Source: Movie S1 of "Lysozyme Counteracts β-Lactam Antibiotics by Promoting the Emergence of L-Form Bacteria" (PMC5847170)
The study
The authors block cell wall (peptidoglycan) synthesis at different steps, genetically or with antibiotics, in bacteria kept in osmoprotective medium, and follow what happens to the walled cells.

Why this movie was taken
It is the case without antibiotic, for comparison with the same strain given penicillin G. The strain is Bacillus subtilis LR2 (Pxyl-murE ispA-). Its murE gene, needed to make the wall precursor lipid II, is expressed only with xylose; here xylose is absent, so precursor synthesis is shut down. According to the methods, cells grow without xylose for about 2 h before mounting. The ispA mutation limits oxidative damage in cells lacking a wall. Cells are under a thin layer of NB/MSM medium (containing sucrose) with 0.2% agar at 30°C. Single panel, phase contrast, no fluorescent marker. One image every 5 min; the number at top right is time in minutes, 0 to 375. Scale bar 5 µm.

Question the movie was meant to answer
What happens to the shape, growth and survival of walled rods over several hours when wall precursor synthesis is off?

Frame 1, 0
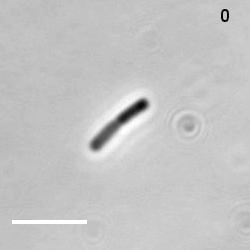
This *B. subtilis* rod owes its shape to peptidoglycan, a thick covalent mesh that holds a turgid protoplast. Normally MurE adds diaminopimelate to the cytoplasmic precursor that becomes lipid II. Lipid II is then flipped across the membrane and inserted by two machineries: the elongation system (MreB-directed Rod complex, with class A PBPs), which lengthens the cylinder, and the FtsZ-directed divisome, which builds septa. Autolysins cut old wall so that the mesh can expand. Without xylose, MurE and the genes after it, down to murB [PMC4244569], run down and insertion should starve, while autolysins and the rest of metabolism may continue. The experiment asks what that imbalance does to the rod when sucrose reduces the osmotic penalty for a weakened wall.

After about 2 h of depletion, the wall still imposes a rod: the pair is about 5 µm long and under 1 µm wide, gently bent, with rounded ends and no bulge. It is probably two sister cells still joined end to end, because optical density steps abruptly at a slight narrowing near the middle, as a completed septum would allow. One sister is phase-dark, meaning dense cytoplasm; the other is distinctly paler, so its cytoplasm is probably more dilute, although a difference in focus could contribute. Density alone does not say which sister is healthier, and a single frame cannot show whether either is growing.

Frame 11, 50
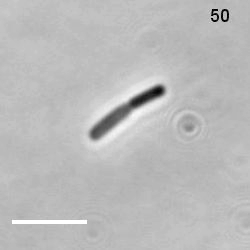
The paler sister is the one that is growing: over 50 min it lengthens steadily from about 2.7 to 3.5 µm, while the dark sister gains only about 10%. The pale cell also fills out slightly, mostly in its half next to the junction, but it remains a rod. Its lower density therefore probably reflects volume expanding at least as fast as dry mass, whereas the dark sister may be dense because its envelope is barely enlarging.

A cylinder can lengthen like this only if autolysins cut old peptidoglycan while the mesh stretches or receives some new material. Residual MurE, leftover lipid II or leaky Pxyl expression could supply it, and phase contrast cannot separate these. The slight widening probably hints that side-wall insertion is faltering. A clearer notch now marks the junction, consistent with two separated cells whose new poles are being shaped, yet they remain attached. Neither cell bulges or lyses.

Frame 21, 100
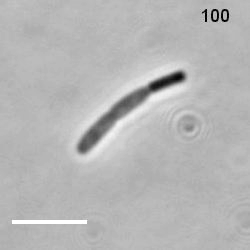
The pale sister is growing faster, so whatever wall precursor remains does not yet limit its enlargement. It goes from about 3.5 to 6.4 µm in 50 min, roughly an 85% gain against 30% in the previous interval. It gets only slightly paler as its volume nearly doubles, so biosynthesis of cytoplasm is roughly keeping pace. The dark sister stays near 2.5 µm and dense: intact but apparently arrested, for reasons phase contrast cannot show.

Shape control in the growing cell is loosening. Its outline becomes uneven and its cytoplasm mottled from about 75 min, and by 90–100 min a shallow waist lies near mid-cell, with the segment next to the dark sister fuller than its neighbours. The waist could be a divisome starting or finishing a septum, which would itself need lipid II, or a stiffer band between weakened side walls that are widening. The cell remains a rod, without lysis or escape of the protoplast.

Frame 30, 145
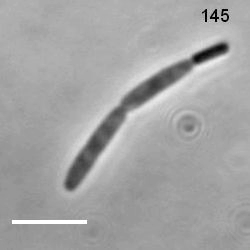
The pale cell's lineage is still enlarging nearly exponentially, from about 6.4 to 12 µm in 45 min, and its mid-cell waist now looks like a division site. The waist deepens steadily into a sharp notch, clear by about 130 min, and the chain kinks there. That favours a septum splitting into new poles over the stiff band I offered at 100 min, although phase contrast cannot prove the septum closed. Since septa are built from lipid II, some precursor probably persists, from leftover MurE or leaky Pxyl.

Both daughters roughly double in length, to about 6 µm, yet neither shows a new constriction, so further division may be lagging behind growth. Each is widest in its middle and tapers toward its ends, as expected if the side wall yields while the more inert poles hold their shape. Their banded cytoplasm probably reflects paler nucleoids between ribosome-rich regions. The dense sister stays near 2.5 µm, still arrested but intact, and is pushed outward by its growing neighbours. No cell lyses or sheds its wall.

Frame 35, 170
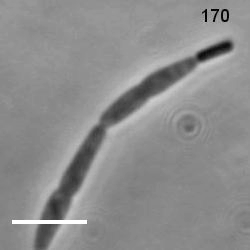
Both growing daughters are now producing mid-cell waists, so division is still being attempted; my suspicion at 145 min that it was lagging was premature. The outer daughter begins to narrow near its middle by about 150-155 min, and the daughter beside the dense sister follows more faintly by 160-165 min. That central placement and near-synchrony fit FtsZ-directed septation, which needs some residual lipid II, but neither septum is shown to be closed.

Growth does not slow. The inner daughter lengthens from about 5.5 to 7.8 µm in 25 min, and the outer one from about 6.4 to at least 9 µm before its tip leaves the field. The outer cell's waist becomes a lopsided step by 170 min, with a broad shoulder on its distal side. The side wall there is probably yielding beside a stiffer septal band, although bending at a splitting septum could add to the offset. The dense sister remains arrested, and no visible cell lyses or sheds its wall.

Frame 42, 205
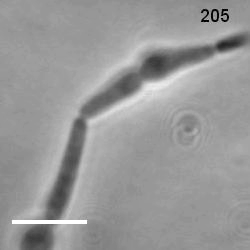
The chain's growth is shifting from lengthening to swelling, the clearest sign yet that side-wall synthesis no longer controls width. Beside the new waist in the inner daughter, the half attached to the dense sister balloons from about 180-190 min, reaching about 1.7 µm across from about 1.3 µm at 170 min. The outer daughter's distal half forms a similar rounded bulge just past its own waist, while the proximal half stays a rod about 1 µm wide and still lengthens. The inner daughter gains about 25% in length in 35 min, against nearly 40% in the previous 25, yet its estimated volume rises by almost half by 195 min, so growth continues but is less confined to the long axis.

Both bulges lie next to a division site, while the older ends stay narrow. Starved wall being digested is only half the likely cause. In this strain background, bulging without MurE is blocked when the class A PBPs are removed, and precursor-depleted cells also need LytE or CwlO [PMC10272550]; so scarce lipid II is probably being inserted in a dispersed way rather than along the Rod track while autolysins keep opening the mesh. The movie reports neither activity. The bulges look darker, as thicker intact cytoplasm would, and nothing visible lyses or escapes. The deepening waists strengthen the case for septation, though closure remains unproven. The dense sister's fading could be defocus as it is pushed out of view.

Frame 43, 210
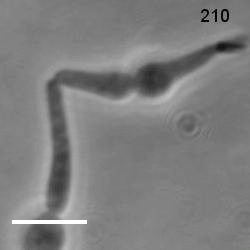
The swelling is spreading to both sides of the inner daughter's waist, so the weakness belongs to the wall flanking the division site rather than to one half-cell. The half nearer the outer daughter, previously a nearly even taper, now bulges modestly, to about 1.5 µm beside that waist and mostly on one side. Its partner bulge reaches about 2 µm and the outer daughter's distal bulge about 2.5 µm. Uneven autolysis or patchy residual insertion probably lets one flank yield first, though bending could exaggerate the asymmetry.

The chain also folds at its oldest internal division site, from about 140° to 85°, while the segments stay fairly straight. That junction behaves as a hinge, probably turned by lengthening cells pushing against agar and neighbours. The inner daughter looks about 10% longer and the outer daughter's proximal half about 20% longer within 5 min, too fast for their earlier pace, so some may be tilted cells settling into the focal plane. The dense sister is still dark, so its earlier fading was probably defocus. No visible cell lyses.

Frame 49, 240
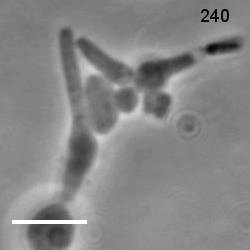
The inner daughter's two halves are giving way one after the other, and cytoplasm is escaping through the weakened flanks of the waist. At 220 min a round body about 1.5 µm across emerges beside the half nearer the outer daughter. By 225 min it is about 2.7 µm long while its parent becomes paler and slimmer, so the jump is mostly outflow. A second small body is separate by 230 min, probably pinched off a lobe of the first. The partner half keeps its dense contents through 230 min; by 235 min it has deflated and its own lumpy body lies beside it, good evidence that a closed septum had separated the two cytoplasms. In the same 5 min this half's cytoplasm also withdraws from the end next to the dense sister, leaving a pale stub that is probably empty wall.

The bodies' smooth, deformable outlines suggest protoplasts held by membrane alone, L-form-like, with sucrose preventing bursting. They persist and the largest lengthens to about 4 µm, while the emptied parents keep rod-like remnants of wall.

The folded hinge parts by 240 min: the outer rod's old pole slides past its sister's, so those two daughters have finally separated, which favours a completed septum there. In the outer daughter, a new septum-like line is flanked by another bulge, and the distal bulge reaches about 3 µm. The dense sister remains unchanged.

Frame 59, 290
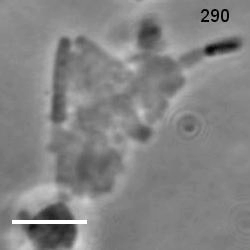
The lineage is switching from walled growth to wall-free, L-form-like growth. Between 260 and 265 min the outer daughter's bulge releases a smooth body about 2.6 by 3 µm, while its parent pales and slims. The adjoining rod keeps dense contents and a blunt new end, so a closed septum very probably protected it. That rod stays near 6 µm, darkens until about 265-275 min and is pale again by 290 min; water exchange, early loss of contents or focus could each explain this. From about 255 min the inner daughter's dense half also extrudes a dark body on its other flank.

A piece of that half is left behind in the pale stub beside the dense sister. It is a ball about 1 µm wide at 260-265 min, and by 290 min it fills the stub as a grey cylinder reaching the dense sister, so a trapped protoplast has probably grown into the shape of its old wall. The outer daughter's distal bulge stays dense and reaches about 3.5 µm, with a bright, vacuole-like pocket at 255-270 min and a small body at its flank by 280 min.

Escaped bodies spread into pale, irregular lobes that crowd together, and small rounded bodies appear by 290 min. Membrane is probably being made faster than volume requires, which in other L-forms drives blebbing and scission without FtsZ [PMC4244569]; overlap hides whether these lobes have separated. Flattening exaggerates the larger area, but wall loss has not caused wholesale lysis. The original dense sister remains arrested.

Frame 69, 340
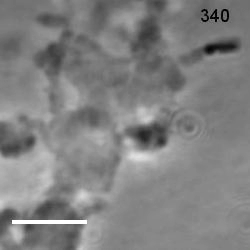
The last growing rod now loses its shape, so the closed septum only postponed its escape. It goes on paling until about 305 min, when small rounded bodies cluster at its blunt new end, though neighbouring lobes could have supplied them. From 310 min dense material gathers in the third of the rod nearest its old pole, and by 320 min a dense body protrudes through the side wall there, while the cylinder toward the new end is left pale and thin. The contents probably drained toward a local breach, this time away from the septum, where autolysins had opened the side wall.

The wall-free material keeps spreading without wholesale lysis. One dense mass roughly doubles in width to about 2.7 µm, becoming lumpy and strongly haloed, so it is probably piling up in depth. Central lobes fade, through flattening or some loss of contents, and more bodies appear around the margin, consistent with L-form-like proliferation, though overlap hides individual scissions.

The dense sister stays arrested and rod-shaped. The grey stub beside it stays filled and cylindrical and does not empty, as expected for a protoplast still confined by a remnant of wall.

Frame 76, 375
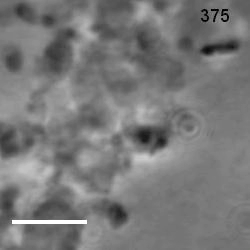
The wall-free lineage now fragments as well as spreads, behaviour typical of L-forms, in which excess membrane drives division without FtsZ. An elongated body at the margin bends and by 375 min resolves into two rounded parts, with at most a faint bridge between them: the clearest candidate scission so far. Between 350 and 355 min a dense lobe about 1.2 µm across swells out on a pale neck, then barely changes, suggesting a burst of outflow. The broad central lobe, still fairly continuous at 360 min, breaks into lumps and clear gaps, through scission, vacuole-like spaces or some local loss of contents.

The last rod's pale cylinder is gone by 360 min, leaving small bodies nearby. The grey cylinder beside the dense sister also disappears between 355 and 360 min, and a sphere about 1 µm wide lies just off its axis. The trapped protoplast has probably slipped out of its sleeve and rounded up, a small demonstration that the wall remnant, not the membrane, had been imposing the rod shape.

The dense sister remains a non-growing rod, as if wall failure requires active growth and autolysis. The growing lineage has lost rod shape but shows no wholesale lysis.

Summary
The rod's shape depends on balance: MurE feeds lipid II synthesis, insertion machineries build new wall, and autolysins open old wall for expansion. With MurE depleted, one of two attached sisters kept growing. It lengthened from about 2.7 µm at 0 min to a two-cell chain of 12 µm at 145 min, with waists suggesting septation, probably on residual precursor. Width control failed from about 180-190 min, when bulges formed beside new division sites, conspicuous by 205 min. Smooth bodies emerged from the inner daughter's halves at 220-235 min and from the outer daughter's bulge by 265 min, and a dense body breached the last growing rod by 320 min. Parent rods paled as their contents left, so the wall had opened locally. In other work this needs autolysins and also residual insertion by class A PBPs [PMC10272550], so it is not plain digestion of a starved wall. Sucrose probably prevented bursting. The escaped, L-form-like material spread into lobes by 290 min and formed many separate-looking bodies by 375 min. The dense sister stayed near 2.5 µm, rod-shaped and non-growing.

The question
Partly answered. For this lineage, the sequence is clear: walled growth continues (0, 145), rod shape fails by local bulging (205), and contents escape into irregular bodies that enlarge and multiply (290, 375). Without antibiotic, loss of rod shape did not end growth or cause wholesale lysis. The non-growing sister kept its shape, so the outcome was not uniform.

The movie follows one pair of cells, with no xylose-fed control. Phase contrast cannot prove that wall is absent, that every body is viable, or that each apparent division is complete. Overlap, defocus and material leaving the field also prevent counting survivors. In the paper's next movie, which appears to be the penicillin G case, two rods or cell pairs lengthen only about 10% in the first 50 min, stop, abruptly turn pale at 125-135 min and release no growing bodies by 495 min, a sharp contrast with this lineage.

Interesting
1. Bulges and the first escapes arose beside division sites, although the last rod opened away from its septum. Diversion of scarce lipid II to septa, or dispersed insertion with local autolysis, could weaken adjacent wall. The location is fairly secure, the cause a guess. FtsZ is reported not to be required for escape under precursor depletion, whereas LytE or CwlO is [PMC10272550], so a septum may choose the site without being necessary. Fluorescent D-amino acids with FtsZ imaging, and mapping bulges after FtsZ depletion, could test it.

2. The dense sister never resumed growth and never lost its rod shape. It may be dormant, damaged or dead, and wall failure may require active growth. Non-growth is clear; its state is unknown. Membrane-potential and viability dyes, xylose restoration, and many sister pairs would help.

3. Neighbouring compartments lost their contents at different times: one half of the inner daughter emptied from 220 min, its partner stayed dense through 230 min, and one outer rod held out until about 310-320 min. Closed septa probably isolated them, though leftover precursor may also differ. I am fairly confident of isolation. Membrane dye and photobleaching of cytoplasmic GFP would test closure.

4. A fragment left in the stub of wall beside the dense sister was a ball at 260-265 min, filled the stub as a cylinder by 290 min, and was replaced by a free sphere at 360 min. It probably grew inside the remnant and rounded up on leaving, which shows the wall acting as a mould. A membrane dye with a wall label would test it.

